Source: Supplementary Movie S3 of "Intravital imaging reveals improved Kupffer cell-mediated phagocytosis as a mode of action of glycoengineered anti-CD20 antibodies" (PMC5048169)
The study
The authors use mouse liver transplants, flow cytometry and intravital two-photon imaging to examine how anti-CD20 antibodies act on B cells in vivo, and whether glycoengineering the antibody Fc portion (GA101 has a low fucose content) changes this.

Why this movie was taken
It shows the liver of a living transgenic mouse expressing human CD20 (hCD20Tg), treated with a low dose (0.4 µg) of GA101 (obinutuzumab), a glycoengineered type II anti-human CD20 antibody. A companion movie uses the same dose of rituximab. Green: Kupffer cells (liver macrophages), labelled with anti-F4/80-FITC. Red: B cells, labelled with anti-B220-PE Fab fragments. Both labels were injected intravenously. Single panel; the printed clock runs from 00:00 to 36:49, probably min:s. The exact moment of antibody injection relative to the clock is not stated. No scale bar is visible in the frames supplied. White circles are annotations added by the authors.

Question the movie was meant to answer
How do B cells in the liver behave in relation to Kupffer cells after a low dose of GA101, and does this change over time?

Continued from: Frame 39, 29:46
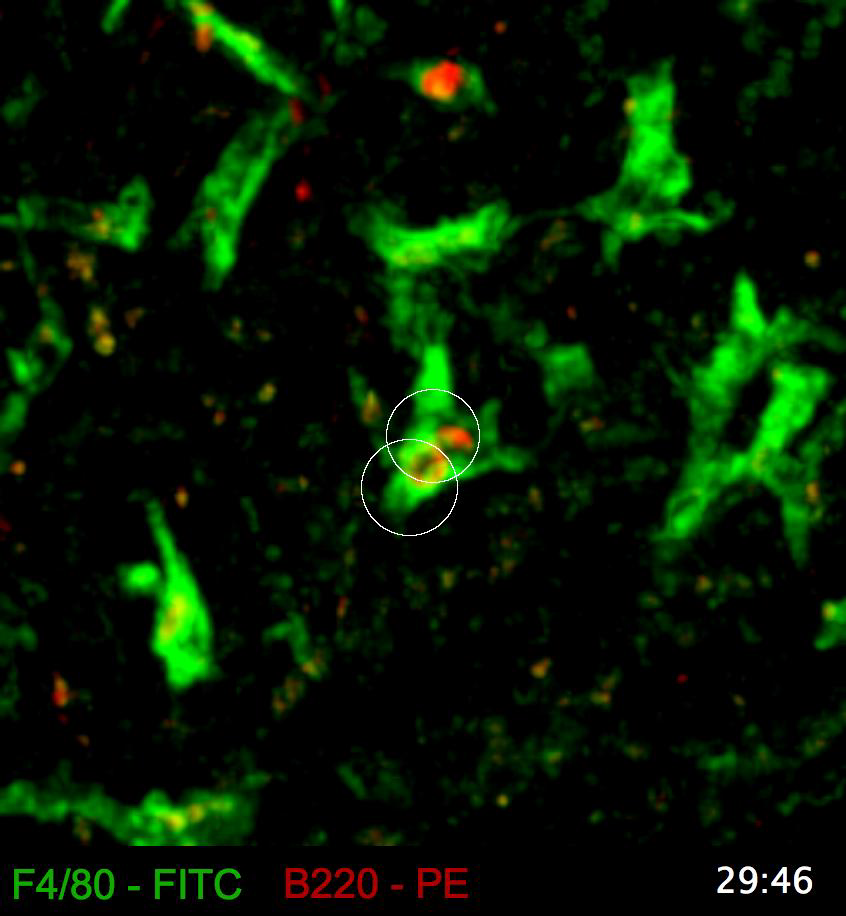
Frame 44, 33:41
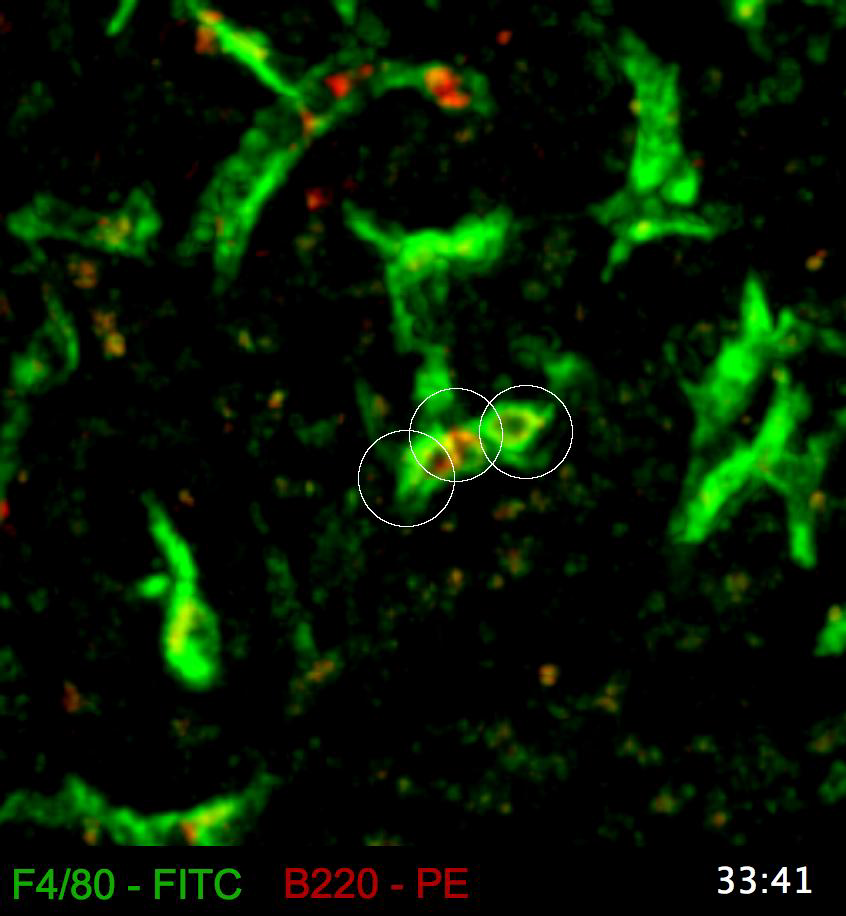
The central Kupffer cell captures a third B cell, and this time the wrapping passes through visible stages. Absent at 29:46, the B cell lies against the macrophage's side process at 30:33, then shifts about one cell diameter while its B220 ring stays largely uncovered through 32:07. F4/80 covers the rim nearest the macrophage body by 32:54 and the whole rim by 33:41. This one-sided advance fits a phagocytic cup zippering around GA101-coated CD20 through Fcγ receptors, and makes a focal shift alone less likely. Holding before wrapping makes capture slower, at over three minutes, but the wrapping itself again takes roughly 94 seconds or less. The delay could reflect receptors or membrane already committed to earlier prey, or simply contact geometry.

Curved B220 outlines of the first two B cells remain in the macrophage, so complete digestion is not evident. Near the upper edge, the long-held B cell becomes notched and irregular. A curved F4/80 process joining it to a neighbouring macrophage appears from 30:33, and with it B220 patches at its far end, two to three cell diameters from the B cell. Those patches appear while the B cell is still nearly whole, so they probably did not come from it; a process extending or coming into focus with older contents fits better.

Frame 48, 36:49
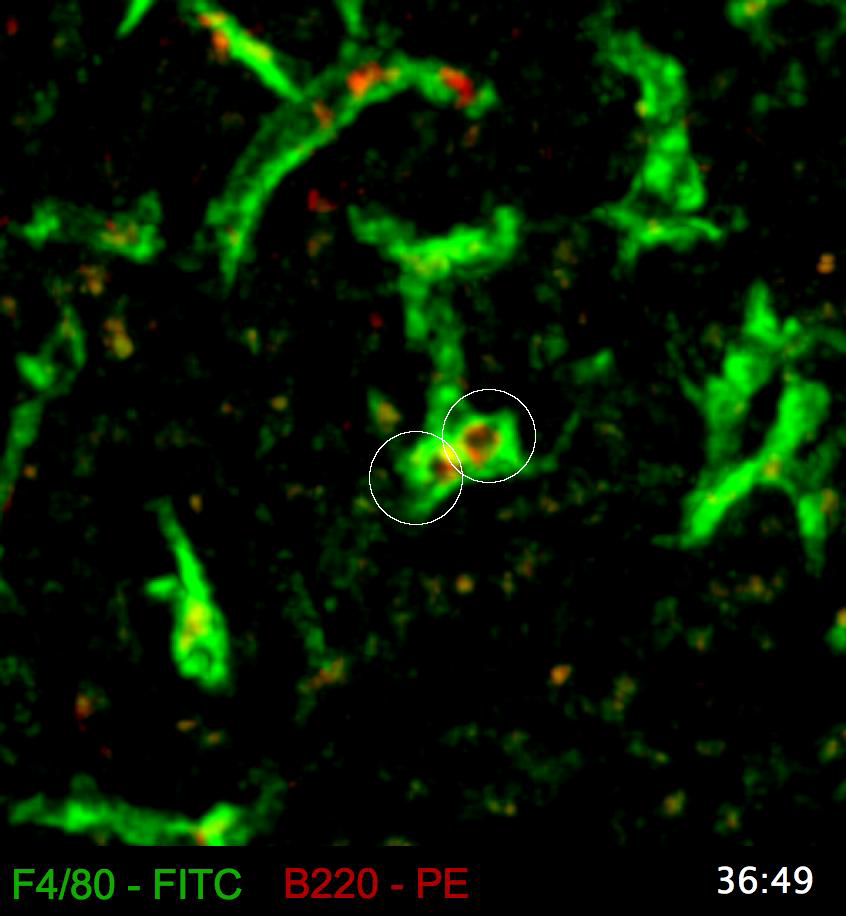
The central Kupffer cell pulls its third B cell inward once it is wrapped, as it did the first two. The B220 ring begins to move after 33:41 and travels about one cell diameter toward the macrophage body by 36:02, then slows almost to a stop, with a thick F4/80 cap on its outer side. Inward actomyosin or motor transport of a new phagosome would explain a move that starts after enclosure and ends beside earlier prey. The first two B cells can no longer be told apart, however. Their curved outlines give way to one bright wedge pressed against the newcomer and faint, broken B220 beyond it. They may be compressed, partly broken down, or out of the focal plane, and the merging makes it uncertain which cell now forms the ring.

That ring is round and well defined at 36:49, with B220 still beside it, so uptake is much faster than any breakdown of B220. B cell killing is not shown.

The B cell near the upper edge shrinks to an irregular remnant against F4/80 processes, some 14 minutes after it was first seen round and whole. B220 patches elsewhere in the curved process grow as more of that process appears, so removal of material and a shift of focus cannot be separated. The wrapping on the central and lower macrophages, absent at baseline, supports GA101-driven phagocytosis by Fcγ receptors, though in one field and only some macrophages.

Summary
Kupffer cells sit anchored in the liver sinusoids, where B cells brought by slow blood brush past their processes. Before the GA101 title card (10:58), contacts were reversible. B cells crept along one macrophage at the lower edge for three to five and a half minutes (03:55–09:24; one cell or two in turn), and an intact ring nearby at 10:11 was probably the last of them, released.

After GA101, contacts led to retention and wrapping. By 17:14, F4/80 surrounded two B cells, one on the central macrophage and one at the baseline docking site at the lower edge. The central macrophage took a second between 25:04 and 26:38. It held a third from 30:33 and wrapped it by 33:41. Wrapping usually took 94 seconds or less, and each of the three then moved inward by half to one cell diameter. In other work, Kupffer cells arrest and engulf anti-CD20-coated B cells [PMC5585239] and carry FcγRIV as their most abundant Fcγ receptor [PMC8620503]. GA101 bridging CD20 to such receptors is the probable cause, but none of these molecules is visible here.

B220 outlines persisted in the central macrophage at 36:49. The lower B cell had no outline left by 29:46, through digestion or loss of focus.

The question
Partly answered. Behaviour did change: before GA101, B cells paused on Kupffer cells without visible wrapping (03:55–10:11); afterwards they were held and enclosed. The clearest evidence is 15:40–17:14 and 25:04–26:38, with the staged wrapping at 30:33–33:41 the strongest sign of an active phagocytic cup. Unwrapped B cells carry almost no F4/80-channel signal, so the collars are not label bleed-through. Wrapping, not pause length, marks the change: in the high-dose rituximab movie an untreated B cell rests on a macrophage for nearly seven minutes unwrapped. Not every B cell was caught, but the one crossing the field at 18:01–19:35 touched no macrophage.

This is one field with few events. Focus drifts slowly in the second half, and overlap in depth can mimic enclosure. The low-dose rituximab movie shows one clear B cell in a single frame, uncaptured, too little for a rate comparison. There is no Fc-silent antibody, so Fc dependence is inferred and the effect of low fucose cannot be judged. B cell death is not shown.

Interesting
First, the central macrophage took up apparently three B cells while several neighbours took none. It may lie on a busier sinusoid or carry more Fcγ receptors. I am fairly sure of the unevenness, not its cause. Mapping blood flow and staining FcγRIV across many fields would separate these.

Second, uptake took minutes, but B220 outlines lasted far longer: the first B cell was still traceable at 33:41, over sixteen minutes after wrapping. Slow phagosome maturation, or label that resists proteases, could explain this. I am moderately sure of the delay. B cells carrying a pH-sensitive dye and a death reporter would time acidification and killing.

Third, near the upper edge, a round B cell seen from 22:43 became an irregular remnant by 36:49, while separate B220 patches appeared in a curved F4/80 process two to three cell diameters away. Kupffer cells tear fragments from antibody-coated iNKT cells [PMC5585239], so piecemeal removal is possible. However, the patches appeared at 30:33, with the process itself and while the B cell was still nearly whole, so they probably came from elsewhere. I am unsure, because focus was changing. Fast z-stacks with separate membrane and cytoplasmic B cell labels would test it.

